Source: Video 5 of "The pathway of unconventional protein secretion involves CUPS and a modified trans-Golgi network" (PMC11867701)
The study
The authors starve budding yeast (Saccharomyces cerevisiae) of carbon and nitrogen in potassium acetate, which triggers secretion of proteins that lack a signal sequence. They study the compartment called CUPS (compartment for unconventional protein secretion), marked by the protein Grh1, and test which membranes and proteins are involved.

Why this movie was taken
It is part of the live description of Grh1-positive structures early in starvation. Living cells express Grh1-2xmCherry (magenta) and GFP-Snc2 (green; Snc2 is a v-SNARE, a membrane fusion protein) and were kept in 2% potassium acetate for 1 h before imaging. The caption does not name the colours; they follow the paper's other two-colour movies. Single panel: a deconvolved 3D view from super-resolution confocal live imaging (SCLIM), optical sections 100 nm apart, on a white grid with X and Y axes. One grid unit is 0.528 µm. One time point every 10 s, played at 20× speed; no clock is printed. Cell outlines are not labelled.

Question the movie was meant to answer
How do Grh1-positive structures behave over time early in starvation?

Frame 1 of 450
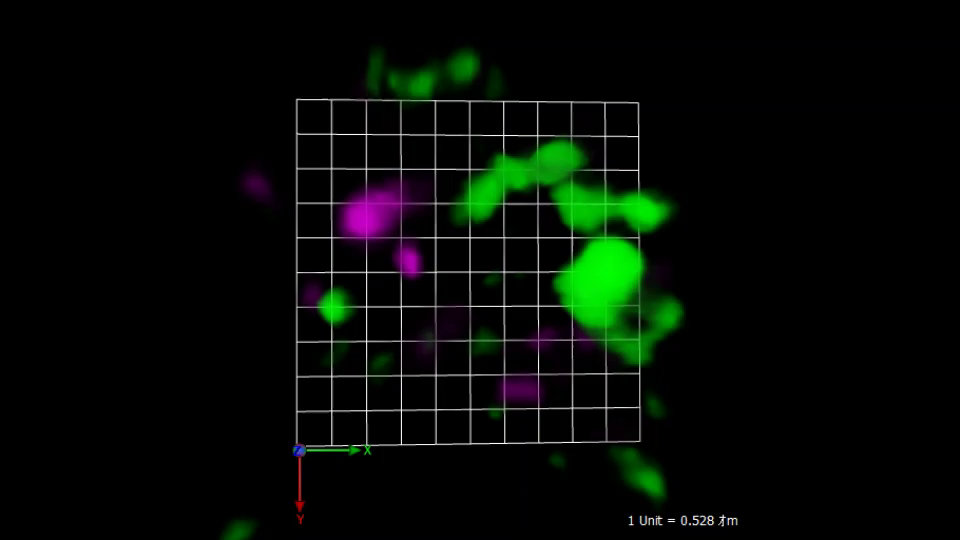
Two membrane systems of a starving yeast cell are being followed. Grh1, the yeast GRASP protein, normally sits on early Golgi membranes and near ER exit sites; in earlier work, starvation gathered it into a few larger structures, CUPS, implicated in exporting proteins that lack a signal sequence. Snc2 is a v-SNARE that drives fusion of secretory vesicles with the plasma membrane and is then retrieved by endocytosis through endosomes and the late Golgi, so its marker reports post-Golgi and recycling membranes. With growth halted in acetate, the movie can test whether Grh1 structures stay put, divide or merge, and whether they meet Snc2 membranes.

About 1 h into starvation, Grh1 is already concentrated unevenly: one body of nearly 1 µm, a neighbour about half that size, and several faint puncta. Snc2 occupies a compact mass about 1.4 µm across, a chain of lobes beside it and scattered smaller bodies, probably clustered endosomal or late Golgi membranes, though some could be plasma membrane. The two brightest Grh1 bodies lie clear of Snc2. Faint Grh1 spots do adjoin a round Snc2 body and the large mass, but without cell outlines a single view cannot show contact or even which cell each belongs to.

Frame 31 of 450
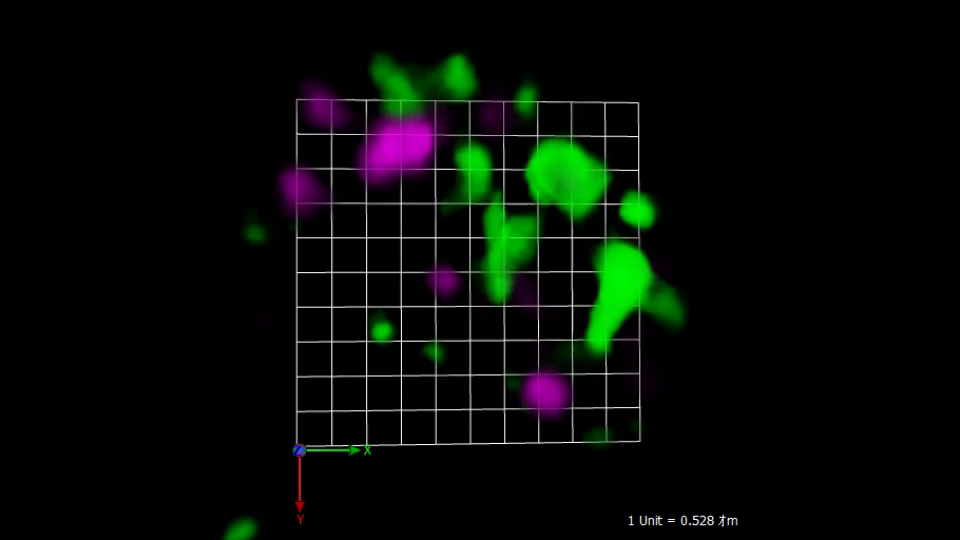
Both membrane systems rearrange within a single time point, 10 s by the stated interval. The largest Grh1 body, if it is the same one, has moved roughly 1 µm and now looks two-lobed, with its edge against a Snc2 lobe. It carries about 60% more signal, so a second structure may have joined it or lie over it. The smaller Grh1 body probably shifted about half a micrometre and dimmed. A third, previously faint, has become a brighter round spot, and two more are now clear near the large one. Grh1 signal in the whole view rose by about 70%, so some of these structures probably came in from another depth. Some Snc2 bodies barely moved, so drift of the whole field does not explain this.

The Snc2 chain has given way to separate lobes, one about 1.3 µm across, and the compact mass is now club-shaped. Fission and fusion of endosomal or late Golgi membranes could do this, as could tumbling or movement in depth. Most of these Grh1 structures are therefore mobile rather than anchored. The two lobes could mean merging or the start of separation, and the new Snc2 contact may be only overlap in projection.

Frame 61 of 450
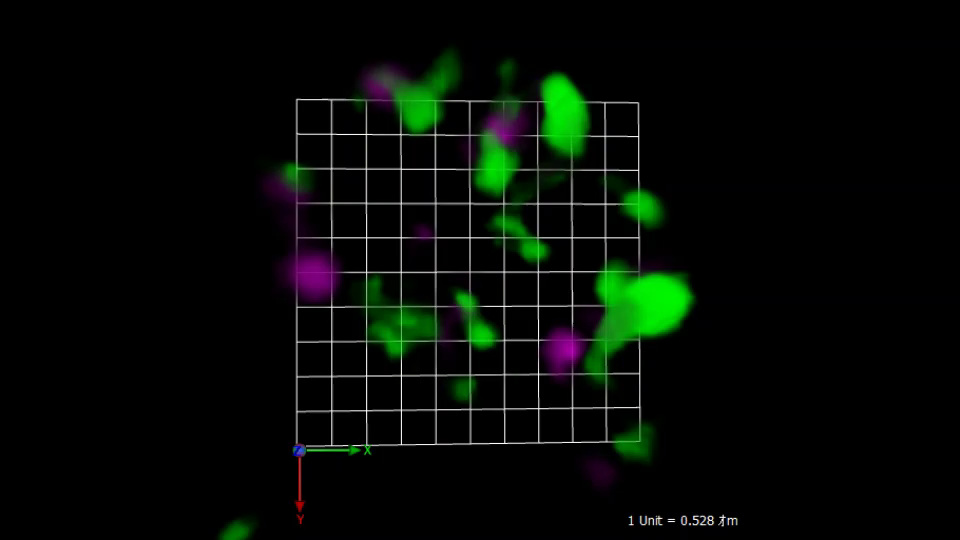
The Grh1 compartment has redistributed again within 10 s, and no body as large or bright as the two-lobed one remains in view. Grh1 now sits in several separate structures: a round one about 0.8 µm across and clear of Snc2, a dimmer one beside an upper Snc2 lobe, and another at the end of the next Snc2 body. The large body may have split, but the pieces in view do not account for it: Grh1 signal across the view fell by about 44%. Some of it therefore probably moved to a depth where it is no longer seen. The single spot near the Snc2 club is easier to follow; it probably shifted about 0.7 µm.

Snc2 membranes remodel just as quickly. The broad mass is now a narrow ellipse, the club a rounded mass with a fainter tail, and an irregular network has appeared where only small puncta lay. More Grh1 structures adjoin Snc2 than before, yet the two markers stay mostly separate, suggesting neighbouring compartments that meet transiently rather than one shared membrane.

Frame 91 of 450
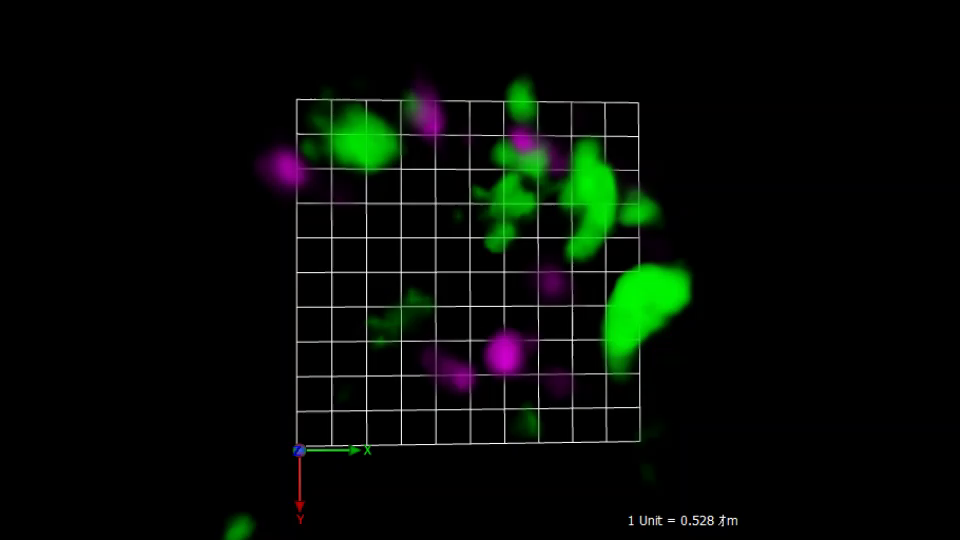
Grh1 remains in several separate bodies that keep moving, with no sign of them gathering into one larger compartment. The spot near the Snc2 club has probably travelled about 0.9 µm and now lies alone as a bright, compact body, while an elongated, dimmer one has appeared nearby. The large round Grh1 body is gone from its former place; it may have moved, changed depth or broken up, and the brighter spot at that edge of the group could be it or its former dim neighbour.

One Grh1 body stays within about 0.4 µm of its earlier position, still wedged between Snc2 lobes even though those lobes have changed shape. My description of contacts as transient was therefore too general: this pairing spans two time points 10 s apart, although the touching is still seen only in projection. Elsewhere, a Grh1 spot now lies apart from Snc2.

Snc2 membranes keep remodelling: the ellipse has become a curved body nearly 2 µm long, and the club's lobe and tail have merged into one outline, consistent with fusion or reorientation.

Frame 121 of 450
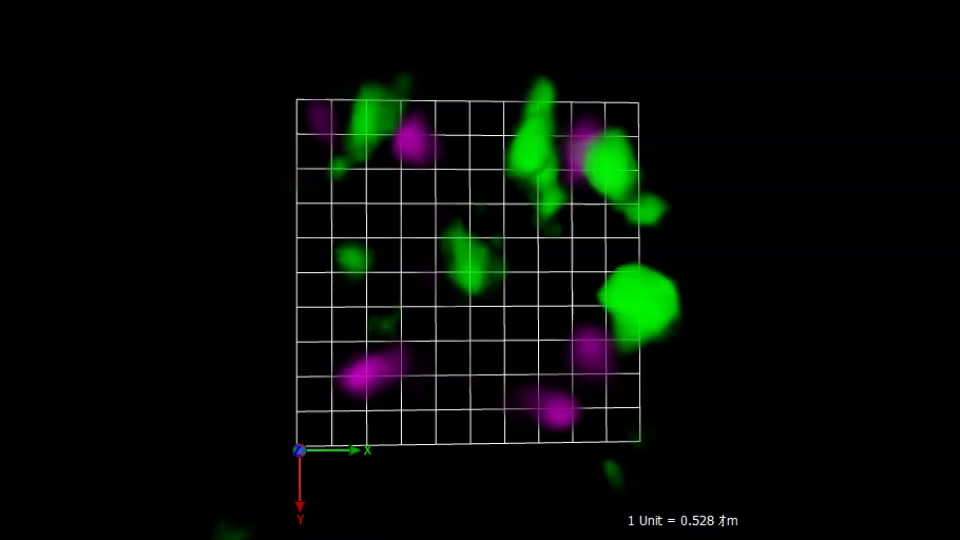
The Grh1 compartment remains a dispersed set of mobile bodies, about six now clear and none dominant. The previously brightest body is no longer visible at its old site; it could be either of two dimmer Grh1 bodies each a little over 1 µm away, or it may have divided. Two Grh1 bodies now have a bright head and a fainter tail, which could be a tubule, a partly joined neighbour or a structure moving while it was scanned. Travel of just over 1 µm in 10 s would suit separate small membranes jostling in the cytoplasm.

The Grh1 body wedged between Snc2 lobes has left that position, so that pairing was not stable, as I had suggested it might be. Another Grh1 body, or the same one about 1 µm away, now borders a Snc2 ovoid, overlapping only at the edge. Meanwhile the upper Snc2 lobes form a chain over 2 µm long, and the curved body has become this ovoid, now touching its small neighbour. These changes could reflect fusion or clustering, but partial overlap still favours distinct compartments.

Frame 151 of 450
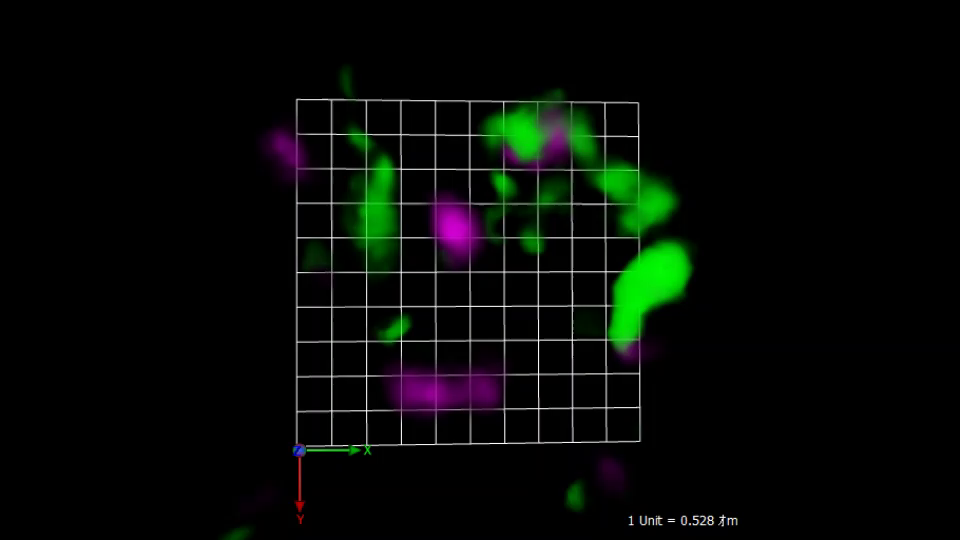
Two Grh1 bodies have probably come together, the first hint that these mobile structures can associate. The two head-and-tail bodies, about 3 µm apart before, are no longer at their old sites. Between them lies a dim, continuous Grh1 band about 1.8 µm long with two lobes roughly 0.8 µm apart. Their earlier tails pointed toward each other, which fits convergence and perhaps tethering or fusion, and fusion of small Grh1 structures is one way larger CUPS could form. A single body stretching, or two overlapping in depth, could look the same.

Grh1 elsewhere stays dispersed: a bright, compact body stands apart from the large Snc2 membranes, and another curves around a Snc2 lobe with more Snc2 on its far side, a closer arrangement than earlier edge contacts.

Snc2 membranes also reorganise. The upper chain has given way to a lobe with smaller puncta and strands below it, consistent with fragmentation, while the ovoid is replaced by an arc of lobes and the large mass is again club-shaped, with a small Grh1 patch at its tip.

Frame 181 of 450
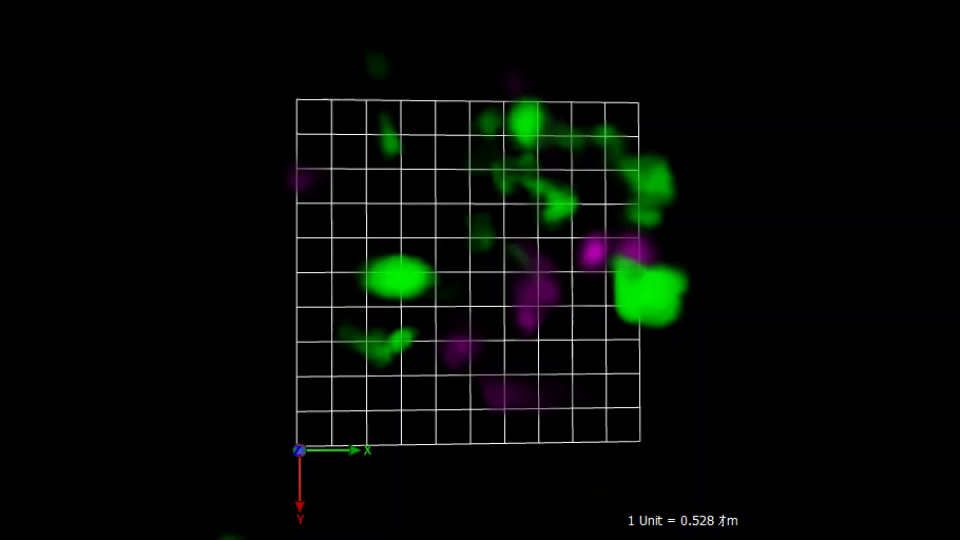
The possible joining of two Grh1 bodies did not last as a visible structure. The continuous Grh1 band is gone, and near its place lie a dim patch and a separate small body about 1 µm away. Together these hold only about a fifth of the band's signal, and Grh1 signal across the whole view has fallen by nearly half. Most of that membrane has therefore probably moved in depth or dispersed into structures too faint to see. Whether the two bodies parted, stayed joined or only overlapped cannot be told.

The bright compact body has also left its site, and a dimmer, multi-lobed one about 1.4 µm long has appeared roughly 1.6 µm away. It could be the same membrane stretched or fragmenting, or several small bodies clustered together, though it too is much weaker than the body that vanished. The Grh1 that curved around the upper Snc2 lobe is also gone, so that close arrangement was temporary. Two Grh1 spots about 0.6 µm apart now sit near the large Snc2 mass, one of them at its edge.

The Snc2 club has become a compact block, and the long body opposite a bright ellipse, through retraction or reorientation. Upper Snc2 puncta now form a branched network, probably by linking or clustering.

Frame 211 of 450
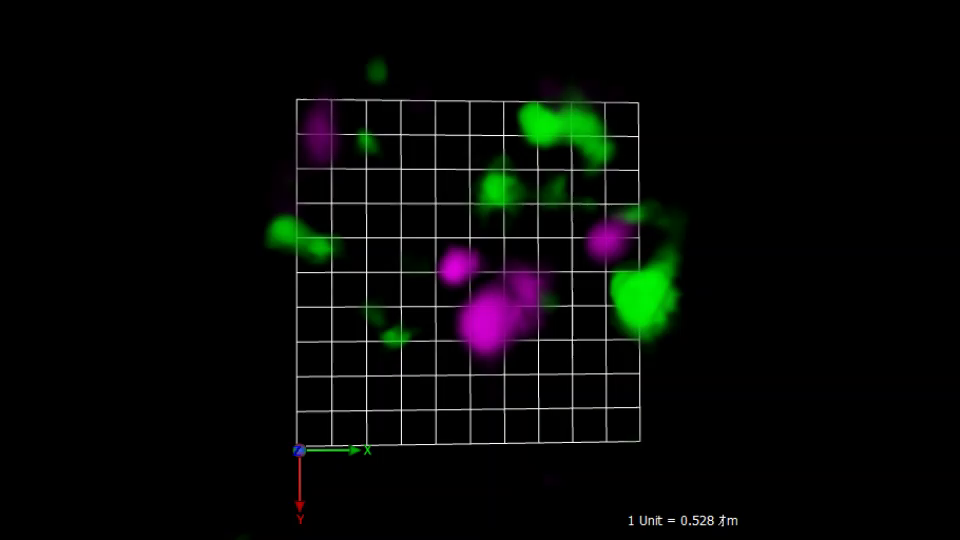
A large Grh1 cluster is now in view: a bright body about 0.9 by 1.1 µm, with dimmer Grh1 lobes against one side, lies between the former sites of the multi-lobed structure and a small dim body. Both have left those sites, and the faint patch nearby is gone too, so they may have joined it. They held only about a quarter of the cluster's signal, however, and Grh1 across the view has more than doubled, so most of the cluster must have come from elsewhere, probably as a large body arriving from another depth. The uneven lobes suggest a cluster or partly joined units. A compact Grh1 body sits about 1 µm away, still separate.

Beside the large Snc2 mass, one round Grh1 body replaces the earlier pair. It carries almost the pair's combined signal, which fits merging.

The Snc2 mass keeps its position but now extends a thin curved arm, possibly a tubule or what remains of the neighbouring lobe. The upper network has become a rounded body and a thick arc, while the bright ellipse is gone. The main Grh1 cluster lies largely clear of Snc2, so its appearance does not involve wholesale mixing with Snc2 membranes.

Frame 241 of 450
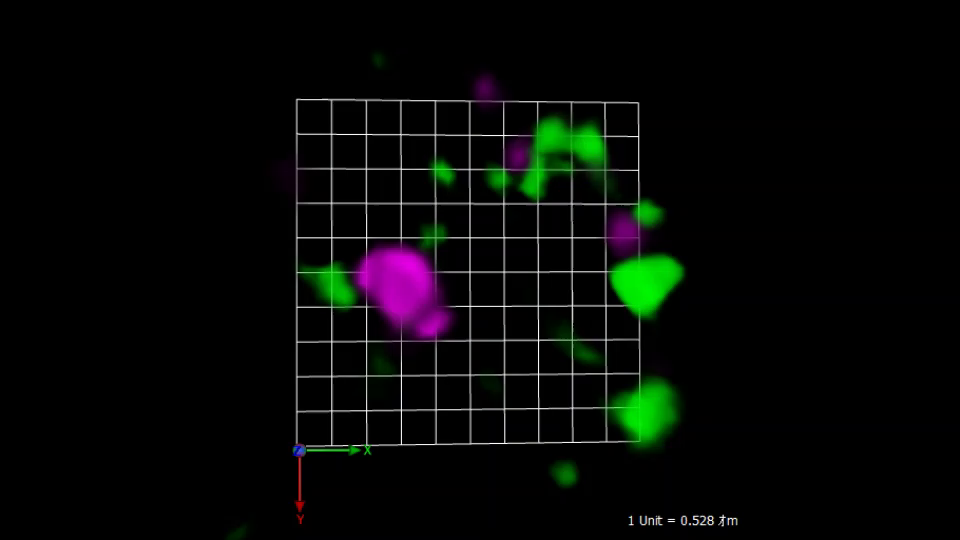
The Grh1 membranes have probably consolidated, with the cluster and its nearby compact neighbour giving way to the largest bright Grh1 body so far. It spans about 1.2 µm and carries a smaller lobe at one end, making the whole about 1.8 µm long. It lies about 1.5 µm from the former cluster, and the separate compact body is gone, which fits small Grh1 structures joining on the way to larger CUPS. The surviving lobe could be a partner still docking or one starting to leave. Tight clustering without membrane fusion, or arrival from another depth, remains possible.

The dimmer Grh1 body near the large Snc2 mass shifted only about 0.3 µm, so not all Grh1 structures are equally mobile.

Snc2 membranes closely flank the large Grh1 body without visible mixing. The Snc2 mass has lost its thin arm, and a separate small body sits near the arm's former end, consistent with scission or retraction. A round Snc2 body, about 1 µm across, has newly appeared elsewhere, probably from another depth.

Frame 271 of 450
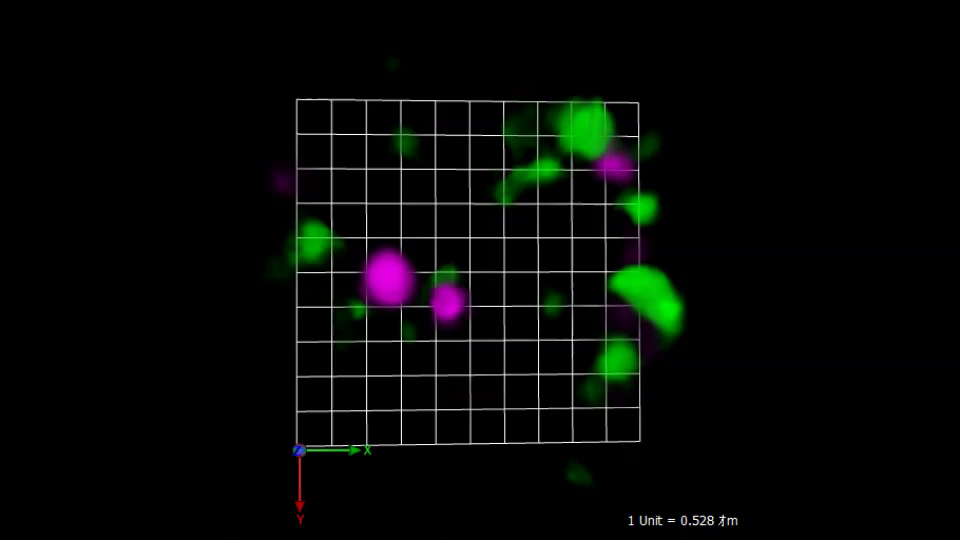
The consolidated Grh1 compartment has probably come apart, so the joining I inferred was not yet a stable step toward a larger CUPS. Two smooth Grh1 bodies, about 0.9 and 0.6 µm long, now lie about 1 µm apart with a clear gap, close to where the large body and its lobe were joined. The lobe was therefore more likely leaving, by scission or by release from a loosely tethered cluster. The main body also shrank from about 1.2 µm. The two bodies together hold about a third less Grh1 signal than the lobed one, and no new Grh1 body appears large enough to hold the difference. Some membrane has therefore probably dispersed, compacted or moved to another depth, not simply passed to the partner.

The Grh1 body beside the large Snc2 mass has faded to a trace, while a brighter one about 1 µm away now abuts an upper Snc2 body; it could be the same structure or another.

Snc2 membranes keep reshaping: the large mass is now a crescent, and the upper arch has given way to a rounded body and a separate strand. The smaller Grh1 body touches a faint Snc2 body in projection, but the markers still barely overlap.

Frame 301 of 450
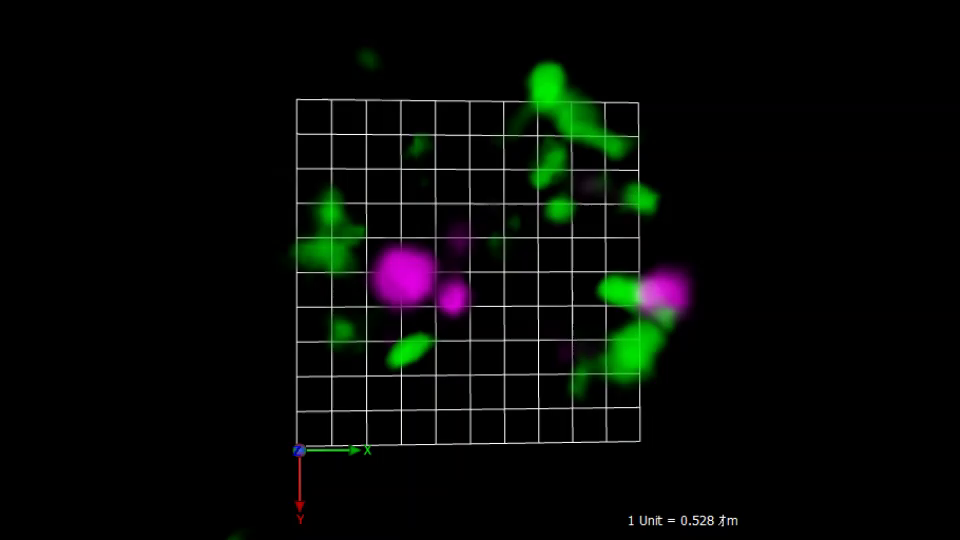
The two Grh1 bodies that had separated have stayed together as neighbours and drawn closer, which fits loose tethering, although two slow-moving bodies side by side would look the same. Their centres are about 0.8 µm apart instead of 1 µm and their edges almost touch. The larger has broadened to about 1 µm, through incoming membrane, a change of shape or rotation. Both moved less than 0.3 µm, far less than most earlier Grh1 bodies, and the faint Snc2 body beside the smaller one is gone, so the pairing does not depend on that contact.

A bright Grh1 body about 0.8 µm across now sits where the Snc2 crescent was, while the Grh1 beside the upper Snc2 body has faded to a trace. It may have travelled about 2 µm, or the weak Grh1 signal near the crescent may have brightened or changed depth. It shows the clearest marker overlap so far, with a Snc2 lobe, suggesting close apposition or limited mixing, though stacking in depth could do the same.

The crescent has given way to that lobe and a larger mass, and the upper Snc2 body to a branched chain, consistent with fission and regrouping.

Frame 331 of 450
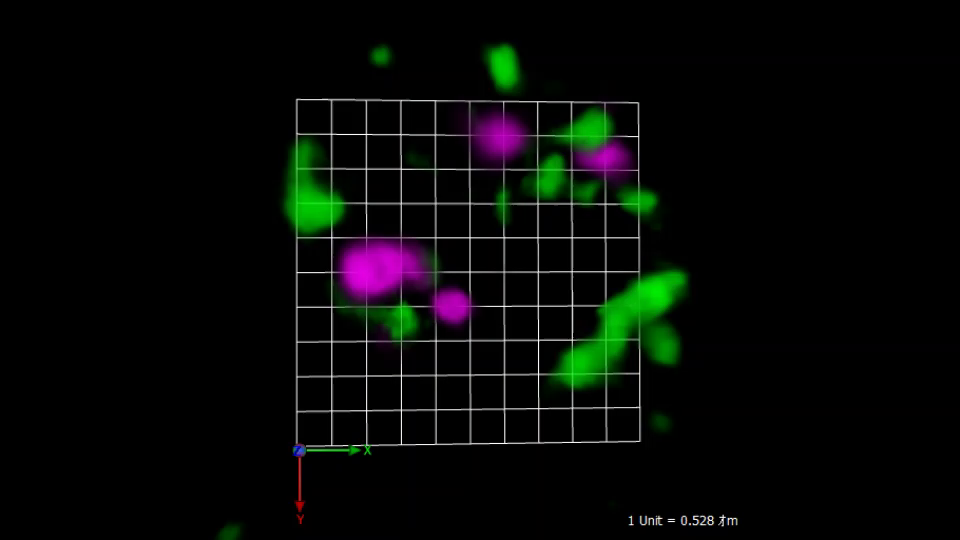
The two paired Grh1 bodies still behave as neighbours, but any link between them is loose and the larger one is changing shape. The smaller moved only about 0.15 µm and rounded up, while the larger shifted about 0.5 µm away and lengthened to about 1.5 µm, with a dimmer lobe that points back toward its partner. The faint Grh1 patch nearby has gone, but it held far too little signal to have become this lobe. The larger body's total signal rose only by about a fifth, so its own membrane probably stretched, began to divide or rotated.

Thin Snc2 membrane now curves along the larger body's lower edge, with a trace at its far end. It suggests close apposition, without the markers visibly mixing.

The Grh1 body that overlapped a Snc2 lobe has left, so that overlap was also brief. Two Grh1 bodies have appeared over 2 µm away; one, against a Snc2 body, could be the faint trace there brightened, or an arrival from elsewhere. In the vacated area, Snc2 lobes have become one continuous body about 2.6 µm long, consistent with fusion or end-to-end clustering.

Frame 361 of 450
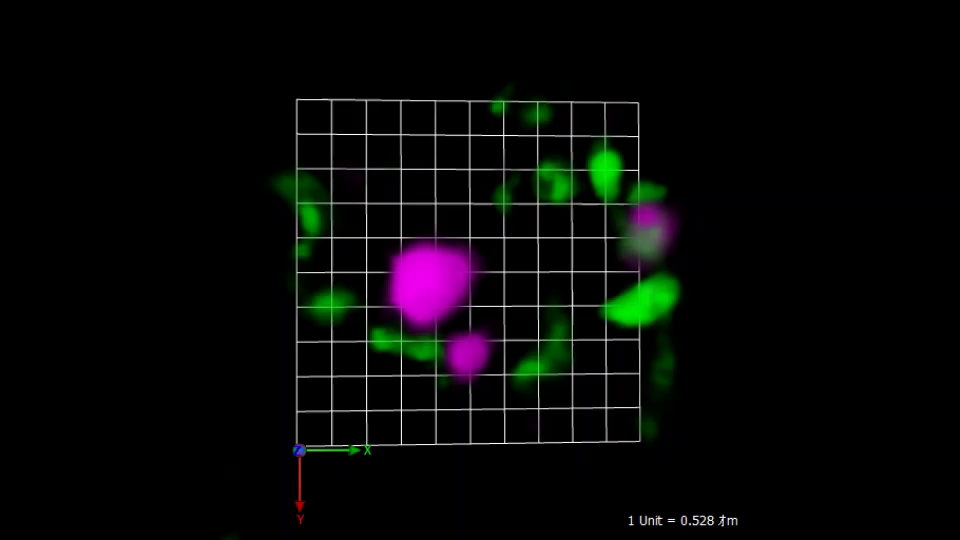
The larger Grh1 body now appears as one smooth, brighter body about 1.4 µm across in both directions, with its dimmer lobe no longer distinct. The lobe may have been taken back in, but that alone cannot explain the change: signal rose by about 60%, and the lobe was already counted in it. The smaller partner, still separate, brightened by about 40% too, so both may have shifted in depth, or Grh1 membrane was added. Earlier large bodies came apart again, so a smooth outline is not proof of fusion. The smaller partner has swung round it: both moved about 0.8 µm, yet their centres remain about 1.2 µm apart, supporting loose tethering or shared confinement.

A Snc2 rod lies beneath the pair and meets the smaller body end-on, so Snc2 membrane still flanks them without mixing. By contrast, another Grh1 body far from the pair overlaps Snc2 over about 40% of its outline, much like the brief overlap two time points earlier; this is either mixed membranes or stacking in depth. It may be one of the two that vanished over 1 µm away.

The long Snc2 body has given way to a compact lobe and a separate bent strand, consistent with fission, and one Snc2 body now looks ring-like, perhaps an endosome with a lumen.

